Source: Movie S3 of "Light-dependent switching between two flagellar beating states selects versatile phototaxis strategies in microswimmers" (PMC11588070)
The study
The authors combine high-speed imaging and modelling to ask how this single-celled alga, about 50 µm long, steers at low and high light intensities. It rolls around its long axis at about 1 Hz while swimming, and is pulled by one main flagellum at its front end, beating at 20 to 40 Hz. Earlier work described two beat patterns, one for forward swimming and one for sideways turning.

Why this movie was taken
It follows one freely swimming cell at higher magnification under the strong-light condition (for such experiments, white light from the side, above 2,000 lx, over about 100 lx background from below). Bright-field colour imaging, no fluorescent marker. The yellow arrow marks the light stimulus; white text at the top names the beat pattern. The blue line is drawn on and appears to trace the flagellum, though the text available does not say so. Sampled at 200 fps, replayed 10× slower; the printed clock runs from 0 to 2.000 s. Scale bar 20 µm.

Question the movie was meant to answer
What do the flagellar beat and the cell's orientation do over time under strong directional light?

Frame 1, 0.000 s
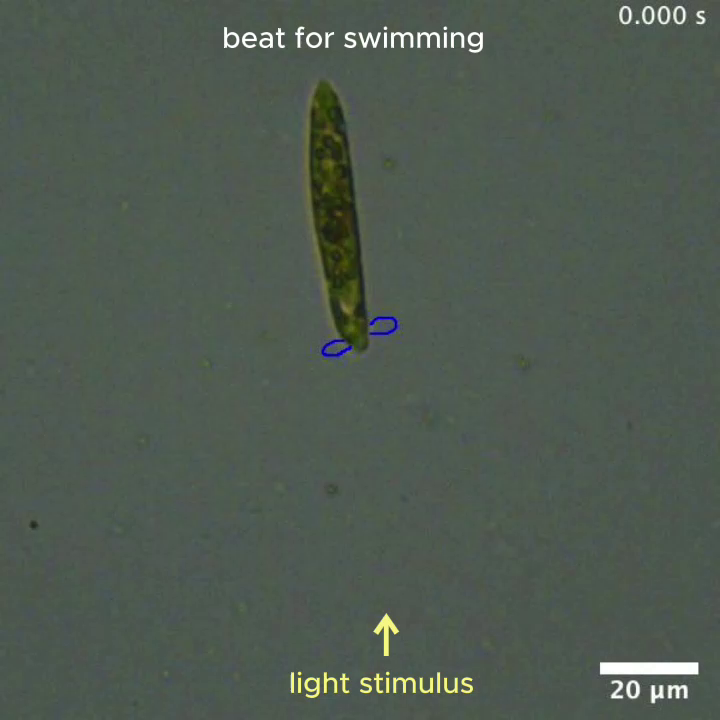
A single Euglena gracilis is in its forward-swimming state, with its front end facing the strong light if the arrow shows the direction the light travels. Its long axis lies within roughly ten degrees of the beam. The flagellar end leads and the tapered tail trails, and the body is extended to about 55 µm, so its flexible pellicle is not contracted into a rounded shape. Chloroplasts fill most of the cell, and the pale patch near the front is probably the reservoir region from which the flagellum emerges.

The drawn trace forms a loop on each side of the front end, consistent with one flagellum thrown into a three-dimensional, lasso-like wave that passes over or under the body. In other work, this beat both pulls the cell forward and rolls it. The photoreceptor, a swelling at the flagellar base containing photoactivated adenylyl cyclases, sits beside the orange eyespot, though neither is resolved here. As the cell rolls, the signal at the receptor can vary with its orientation to the light, and light-driven cAMP changes probably help alter the beat.

Strong light commonly drives Euglena away from the source. The experiment asks whether and when this cell switches to its turning beat, and how that reorients it. One frame cannot yet show rolling, speed or a response.

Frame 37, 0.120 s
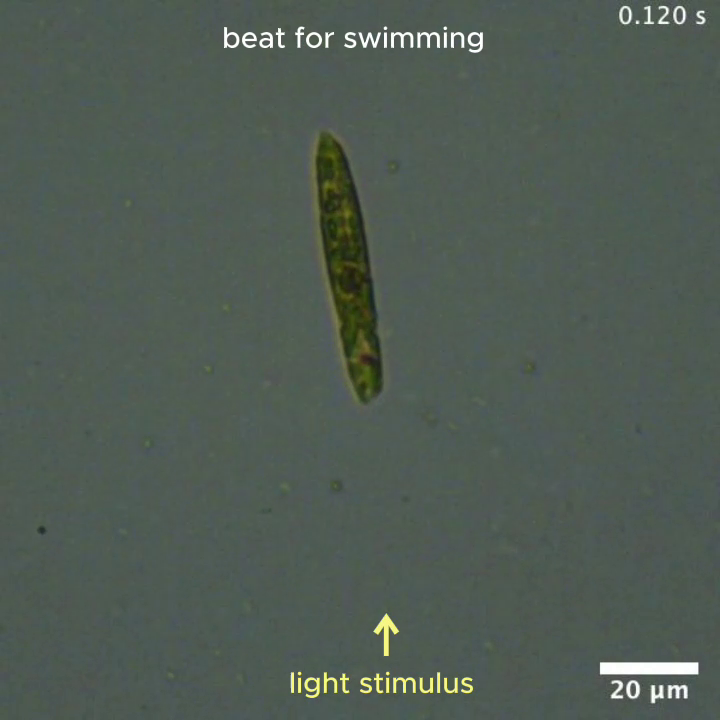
The cell keeps its forward-swimming beat and pulls itself about 10 µm toward the light source in 0.12 s, close to 90 µm/s. Its long axis rocks by roughly three degrees, reversing about every 20 ms, with almost no net turn. That would fit one small recoil per stroke at about 24 Hz, within the known beat range. The traced flagellum changes from loops on both sides of the front end to one side; where no trace is drawn, the flagellum may be hidden against the body or out of focus.

The cell is also rolling. The eyespot, unresolved earlier, is now probably the dark reddish spot beside the pale reservoir: it emerges at one flank and reaches nearly the middle of the visible face in about 0.1 s, roughly a fifth of a turn. The roll is therefore nearer 2 Hz than the typical 1 Hz, still within the 1–2 Hz given in other work [PMC13024336]. Because the cell points nearly along the beam, this roll probably changes the eyespot's shading of the photoreceptor only modestly. No turning response is visible yet.

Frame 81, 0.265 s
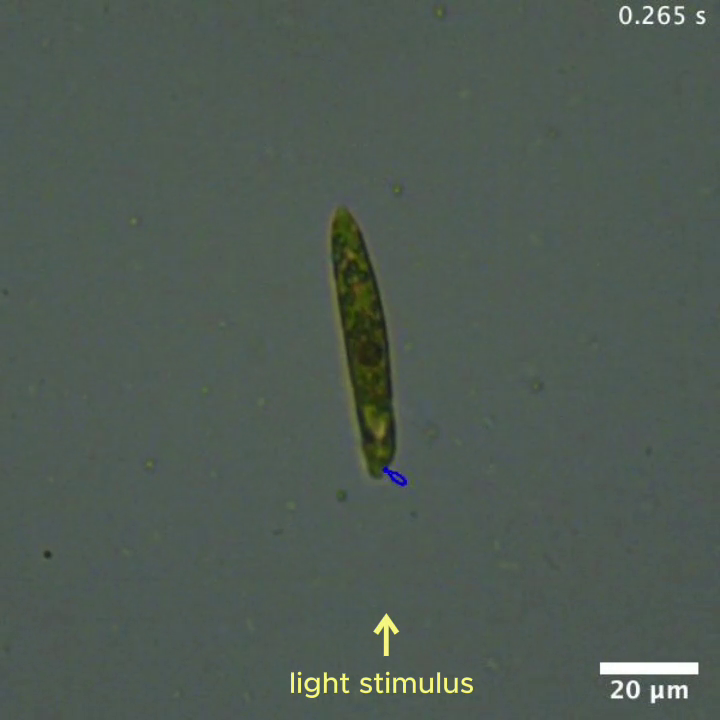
The cell is still pulling itself toward the light, but its steady forward-swimming state may be ending. It advances about 15 µm in 0.145 s; nearby particles drift roughly 4 µm the same way, so its own swimming is nearer 80 µm/s. Its long axis rocks between about 6 and 12 degrees from the beam, with no clear net turn.

The cell rolls on at about 2 Hz: the eyespot passes from the middle of the visible face toward the opposite flank, reaches it at about 0.25 s and then becomes faint, and the chloroplast pattern shifts steadily with it.

The flagellum's traced loops appear on one or both sides during forward swimming, as a three-dimensional wave would. By 0.265 s only a small loop remains beside the front tip and the authors' swimming label has gone. This may be the start of a light-triggered beat switch, but one stroke phase could look similar, and the body has not reoriented.

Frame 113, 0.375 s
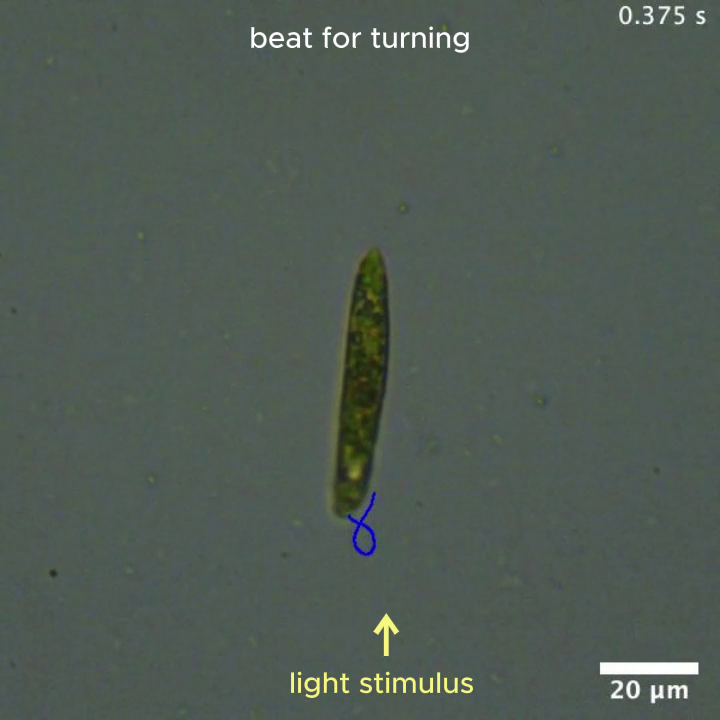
The cell has switched to its turning beat, which supports the earlier suspicion of a beat change. The front end swings steadily away from the flank where the flagellum is mostly traced, rotating the long axis by about 15° in 0.11 s, more than the earlier stroke-by-stroke rocking. Much of the turn comes in two steps about 40 ms apart, perhaps one push per beat at roughly 25 Hz.

The flagellum now loops beside and ahead of the front tip, and probably pushes fluid toward its own side, driving the front the other way. Forward swimming falls to about 50 µm/s on average after allowing for drift, and is lowest at the end, as expected if effort goes into sideways force. Rolling stops by about 0.3 s: the chloroplast pattern, sliding across the body until then, freezes with the eyespot near the flank on the side the cell is turning toward.

Photoactivated adenylyl cyclases may have triggered the switch through cAMP; their knockdown abolishes the cell's response to a rise in blue light [PMC5325543], but this movie does not show the signal. The cell has only crossed the beam axis, about 8–9° on one side to 6° on the other, so it still faces the light.

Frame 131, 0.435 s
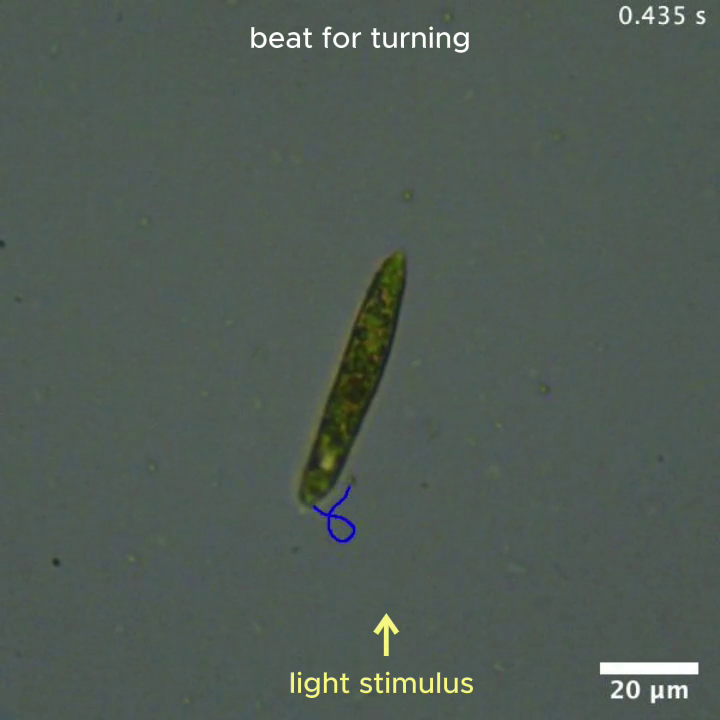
The turning beat now swings the cell faster, and one stroke at a time. The long axis goes from about 6° to 20° off the beam in 0.06 s, nearly twice the previous rate. The flagellum first reaches ahead of the front tip and sweeps toward its own flank as the cell rotates about 5°. It then folds across the tip for some 20 to 30 ms while the axis hardly moves. It loops ahead and sweeps again, adding about 7°. This suggests power and recovery phases repeating at roughly 20 Hz.

The front swings about 8 µm and the tail about 5 µm the other way, so the cell pivots a little behind its middle, as a sideways force at the front would cause. Relative to drifting particles it still advances, at only about 30 µm/s. The pellicle holds its length, so body contraction is not driving the turn. The pale reservoir stays visible, so little roll occurs and successive kicks add up in one direction. The cell still mostly faces the light.

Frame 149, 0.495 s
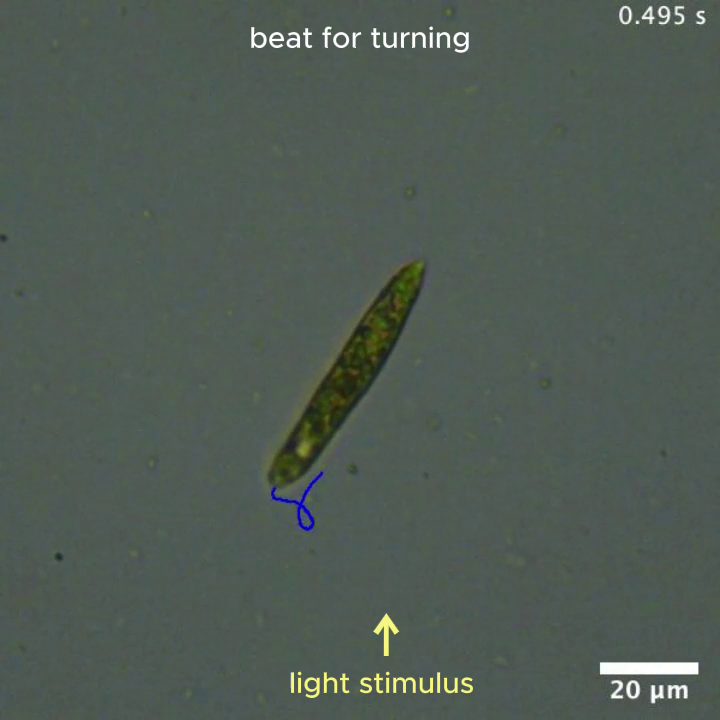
The turning beat delivers another kick, and the long axis goes from about 20° to 33° off the beam. The average rate has barely changed, but the turn comes almost entirely in the second half of the stroke. Until about 0.465 s the flagellum unwinds from its own flank and lies nearly flat across the front tip, while the axis turns only 2–3°. A fresh loop then forms near its base, on the side the cell is turning toward, and passes ahead of the tip to the other flank as the axis turns roughly 10° in 30 ms.

This supports the power and recovery phases inferred earlier. It also suggests that the bend travels from base to tip, as a wave driven by dynein motors along the axoneme would. The loop returns after about 53 ms, so the beat is near 19 Hz, just below the quoted range.

Relative to drifting particles the cell hardly advances, perhaps 20 µm/s. Its unchanged length and steady internal pattern suggest little tilt or roll, so the kicks keep adding up.

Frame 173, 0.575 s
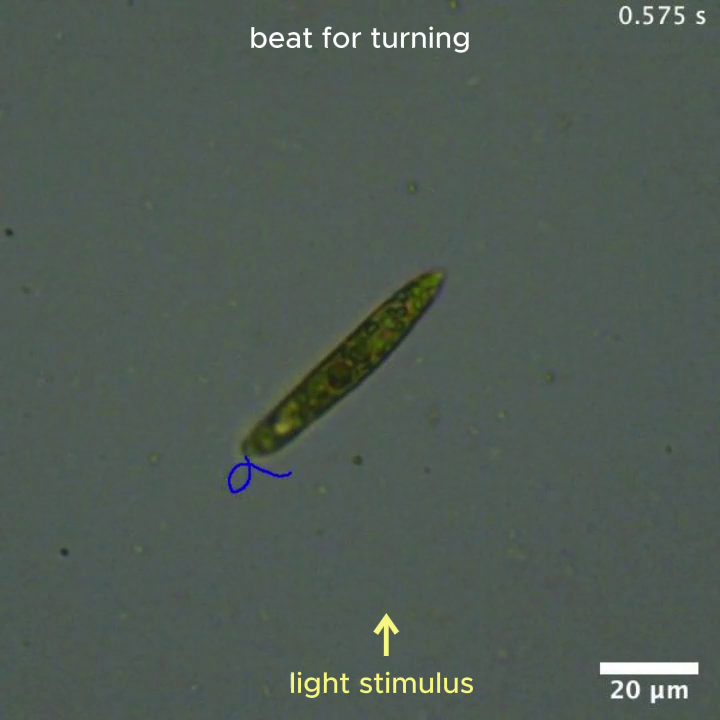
The cell keeps repeating its turning beat while almost giving up forward travel, and its long axis goes from about 34° to 48° off the beam. Most of that comes from one kick: the axis gains only 2-3° by 0.520 s, about 6° in the next 15 ms, then nearly stalls until 0.560 s before the next stroke adds about 3°. Each kick starts as a loop near the flagellar base, on the side the cell is turning toward, sweeps ahead of the tip. The loop re-forms after about 55 ms, or 18 Hz, supporting the base-to-tip wave.

Relative to drifting particles, the cell barely advances along its axis but shifts about 2 µm sideways into the turn, as a sideways force on the front would cause. The reservoir stays in view, so roll remains small. The photoreceptor's exposure therefore probably changes slowly, which could keep the turning beat on, though the movie does not show that signal. The cell still points partly toward the light.

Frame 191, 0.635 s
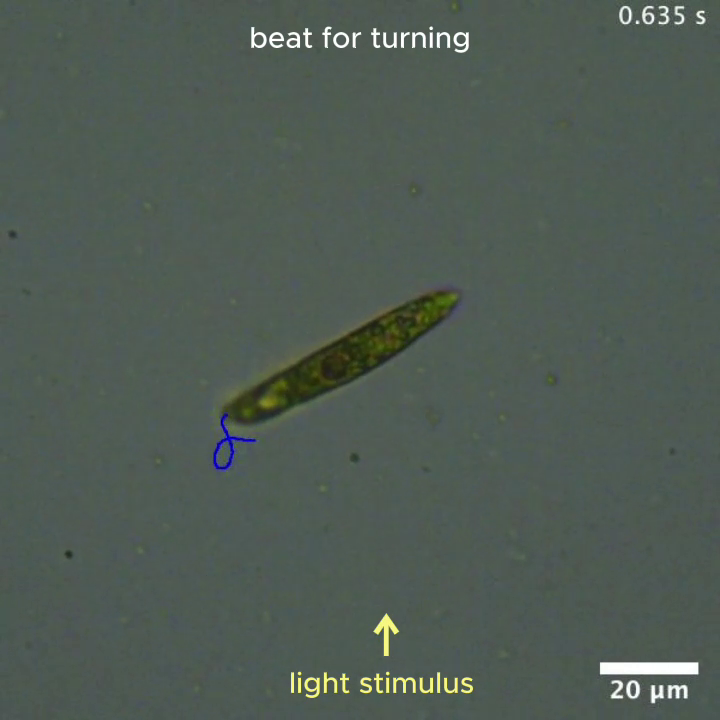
The cell has made one full turning stroke and begun another, bringing its long axis from about 47° to 62° off the beam, so it is now nearer broadside to the light than facing it. As the flagellar loop passes from the turning side to ahead of the tip, the axis gains about 6° by 0.595 s. It then holds near 53° until 0.615 s while the loop shrinks toward the free end and the flagellum opens into a nearly straight, hooked thread. A new loop appears on the turning side by 0.625 s, and the next sweep adds about 8° in 20 ms. The loop returns after about 50 ms, near 20 Hz, again consistent with a base-to-tip wave.

Forward travel is essentially zero, but the cell shifts another 2 µm into the turn. The pale reservoir, nucleus-like body and chloroplast pattern barely shift across the cell, although the roughly 2 Hz roll seen while swimming would have carried them about half a turn since 0.375 s. Suppressed roll probably keeps the kicks in one plane.

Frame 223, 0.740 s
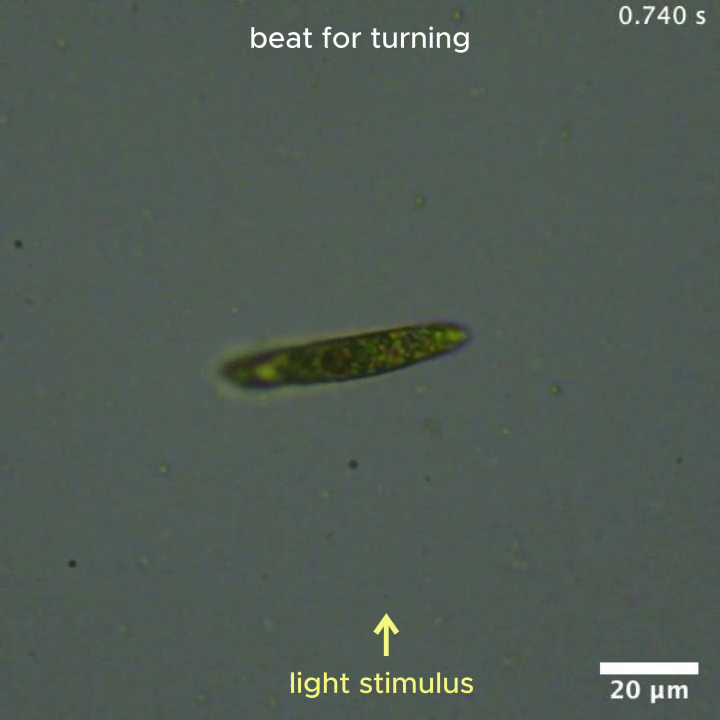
The cell adds two more turning kicks and is now almost broadside to the light, its long axis going from about 62° to 81° off the beam. The flagellum is last traced at about 0.645 s, its loop still sweeping ahead of the tip. The axis barely moves until 0.665 s, gains about 9° by 0.695 s, then nearly stalls until a similar kick between 0.720 and 0.745 s. That spacing, about 55 ms, is close to the earlier strokes at about 19 Hz. With no trace after that sweep, the rhythm now rests on body movement alone.

Relative to drifting particles, the cell gains no ground forward but shifts about 2 µm sideways into the turn, so the beat still pushes mainly sideways. The reservoir and a round mid-body organelle, possibly the nucleus, keep their places, again indicating little roll.

The front end blurs and the cell appears about 5% shorter. It is probably tipping out of the focal plane, so the turn is no longer purely flat, which may also hide the flagellum. A slight pellicle contraction is less likely but not excluded.

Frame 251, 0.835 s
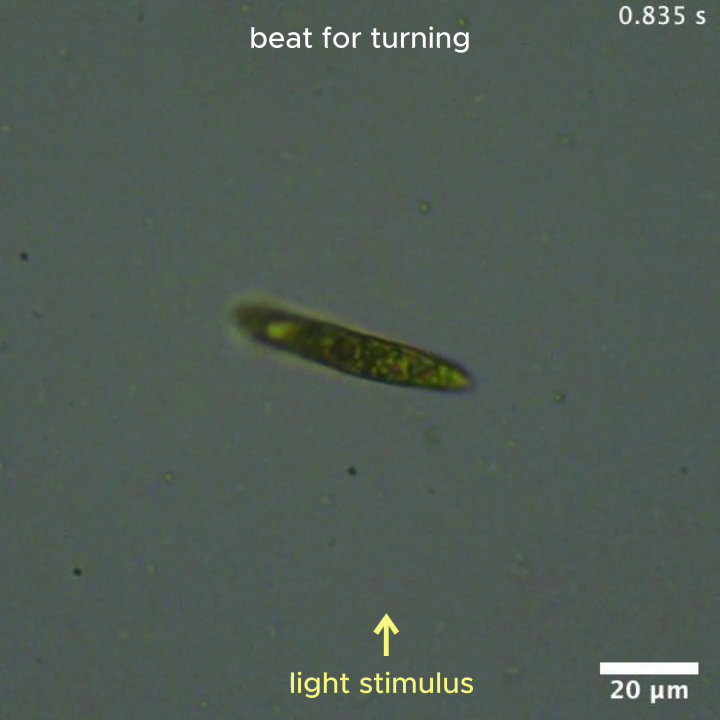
The turning beat carries the cell past broadside at about 0.785 s, so its front end now points slightly away from the light for the first time. The long axis goes from about 81° to 107° off the beam. It stalls until 0.760 s, gains roughly 18° in the next 40 ms, stalls again until 0.815 s, then adds about 8°. The larger kick may mean a stronger stroke or two merged ones; no flagellum is traced to decide.

Relative to drifting particles, the cell gains nothing along its axis but shifts about 2.5 µm sideways, now directly away from the source. This is sideways push, not yet swimming away. The reservoir and round organelle hold their places, so roll stays small.

The front remains blurred while the tail is sharp, and body length is steady, supporting slight tilt over progressive contraction. The turning beat evidently does not stop at broadside. Probably the photoreceptor is still lit enough to maintain it, or the cAMP-linked response outlasts its trigger; the movie cannot separate these.

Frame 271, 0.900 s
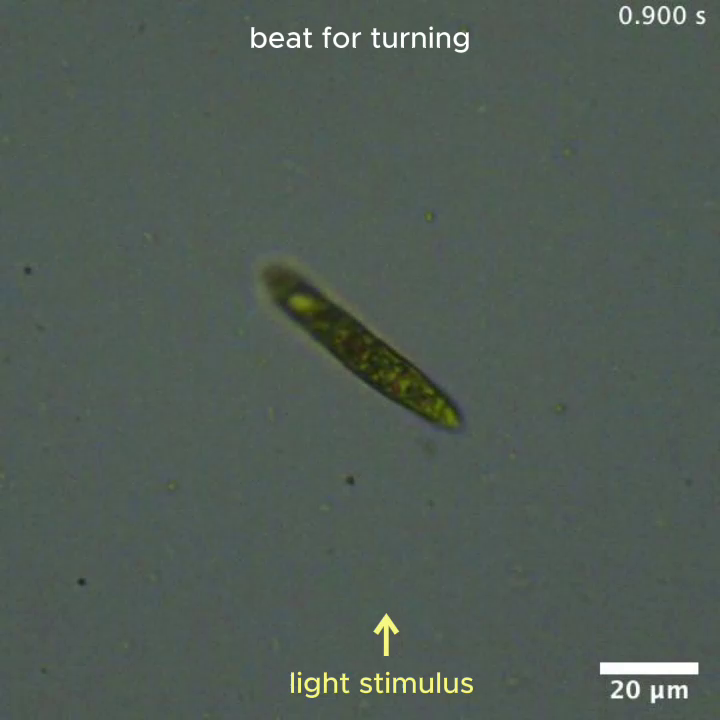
The turning beat continues well past broadside, taking the long axis from about 106° to 128° so that the front now points clearly away from the light. The cell gains about 13° by 0.865 s, barely rotates until 0.880 s, then swings another 8° or so. Joined to its start at 0.815 s, the first swing totals about 20°, and successive pauses end roughly 55 to 60 ms apart. The earlier 18° swing was therefore probably one strong stroke rather than two merged ones; at a nearly unchanged rate of about 18 Hz, each of these two beats turns the cell about twice as far as the roughly 10° kicks before broadside.

Relative to drifting particles, the cell still makes no forward progress but slips about 2.5 µm into the turn. The reservoir stays near the midline, so roll remains small, although the round organelle is less distinct.

With light now arriving from behind, the chloroplast-packed body may begin to shade the photoreceptor. Any such drop has not yet ended the turning beat.

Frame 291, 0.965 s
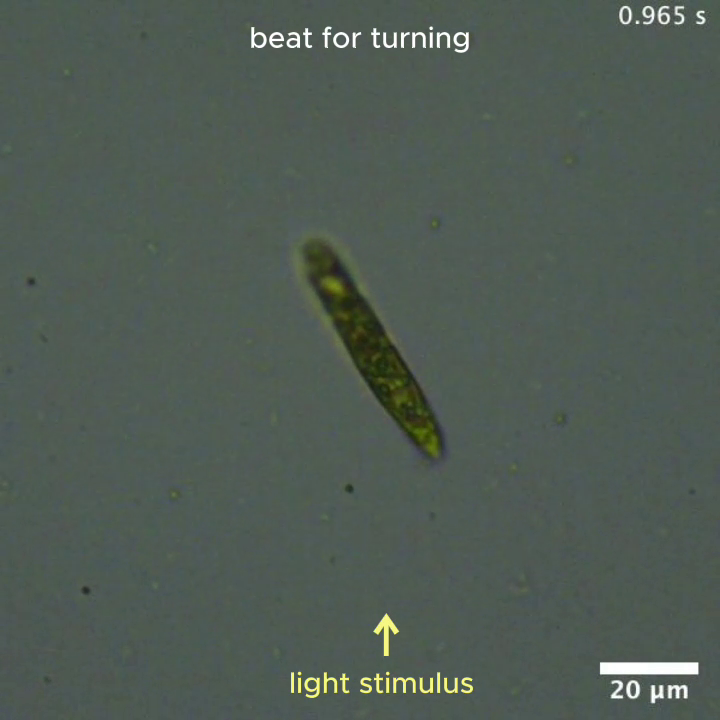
The cell keeps its turning beat and swings almost all the way round, its long axis going from about 128° to 149°, so the front now points within roughly 30° of directly away from the light. The previous kick finishes with about 6° by 0.915 s, the axis nearly stalls until 0.935 s, and a new kick adds about 13° in 30 ms. The pauses end about 55 ms apart, near 18 Hz. The completed stroke totals only about 15°, less than the 18–20° of the two before it but still more than the roughly 10° kicks made while the cell faced the light, so strokes may have passed their strongest.

Relative to drifting particles, the cell slips about 2.5 µm into the turn with no clear advance, so it is not yet swimming away. The reservoir stays near the midline and body length is steady, again arguing against much roll or contraction.

The chloroplast-packed body now lies more nearly between source and photoreceptor. If shading reduces photoactivated cyclase activity, either enough light still reaches the receptor or the response decays more slowly than a beat.

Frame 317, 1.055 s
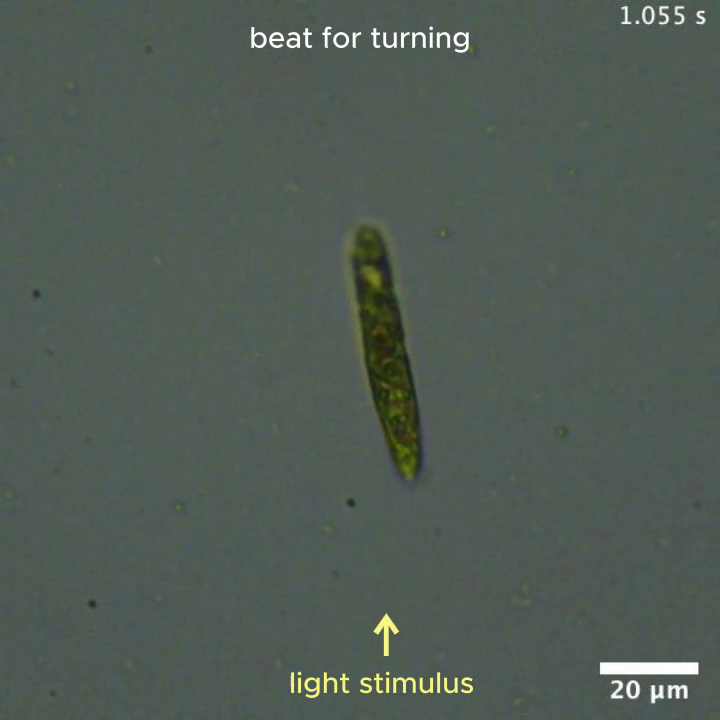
The turning beat has brought the cell almost tail-first to the source, its long axis going from about 149° to 170°, and the beat has not yet visibly given way to forward swimming. The axis moves little until about 0.985 s, gains roughly 11–13° by 1.025 s, stalls until 1.040 s, then swings another 5° or so. The pauses again end about 55 ms apart, near 18 Hz. The average rate falls from about 300 to 240°/s because successive strokes are shrinking, about 16° and then 14°, while their timing holds.

Relative to drifting particles, the cell slips about 3 µm into the turn and may advance 1 µm, too little to show renewed swimming. The reservoir and round organelle nearly keep their places, whereas the roughly 2 Hz roll of swimming would have made well over one full turn since 0.375 s. Suppressed roll has therefore let the kicks add up to a near-complete reversal.

Light now arrives along the chloroplast-filled body, which probably shades the photoreceptor most strongly in this orientation; falling cAMP could end the turning beat, but neither is shown here.

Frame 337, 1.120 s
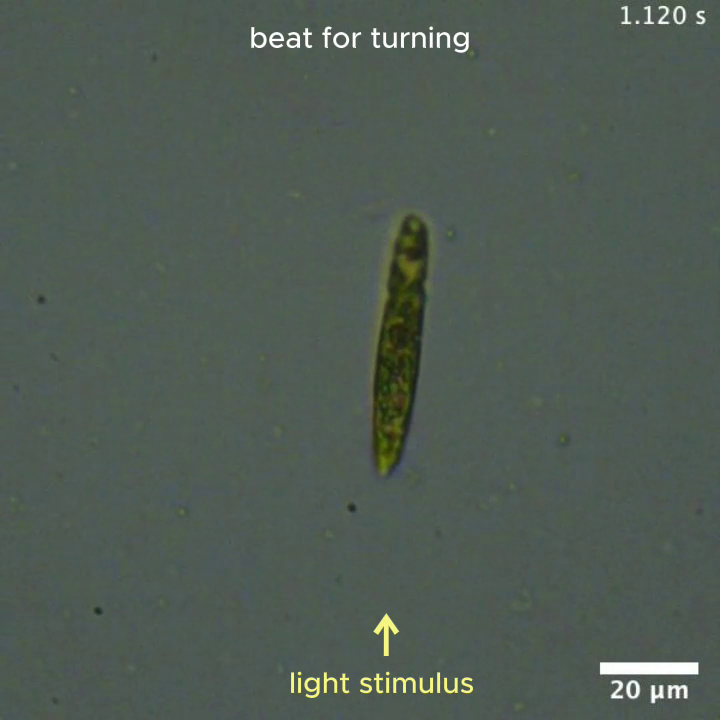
The turning beat carries the cell through exact alignment, tail toward the source and front facing away, at about 1.105 s, and then past it. The long axis goes from about 170° to 186°. The previous kick ends near 1.075 s, the axis nearly stalls until 1.095 s, and a new stroke adds about 9° in 25 ms. Pauses again end about 55 ms apart, but the strokes keep weakening, to about 11° and then 10°.

Relative to drifting particles, the cell slips about 2 µm sideways but now advances 2–3 µm away from the light, roughly 40 µm/s. Forward thrust may be returning while sideways kicks persist, though one short interval is weak evidence. The front sharpens, so it is probably levelling into the focal plane, which could account for part of this advance. The reservoir changes outline and a dark patch, probably the eyespot, begins to move in beside it, so rolling is probably restarting as the kicks weaken.

Overshooting suggests that alignment does not stop the turn at once. If body shading lowers photoactivated cyclase activity, a delay would be expected: in other work, cAMP takes about 100–200 ms to change measurably after a light change [PMC13024336].

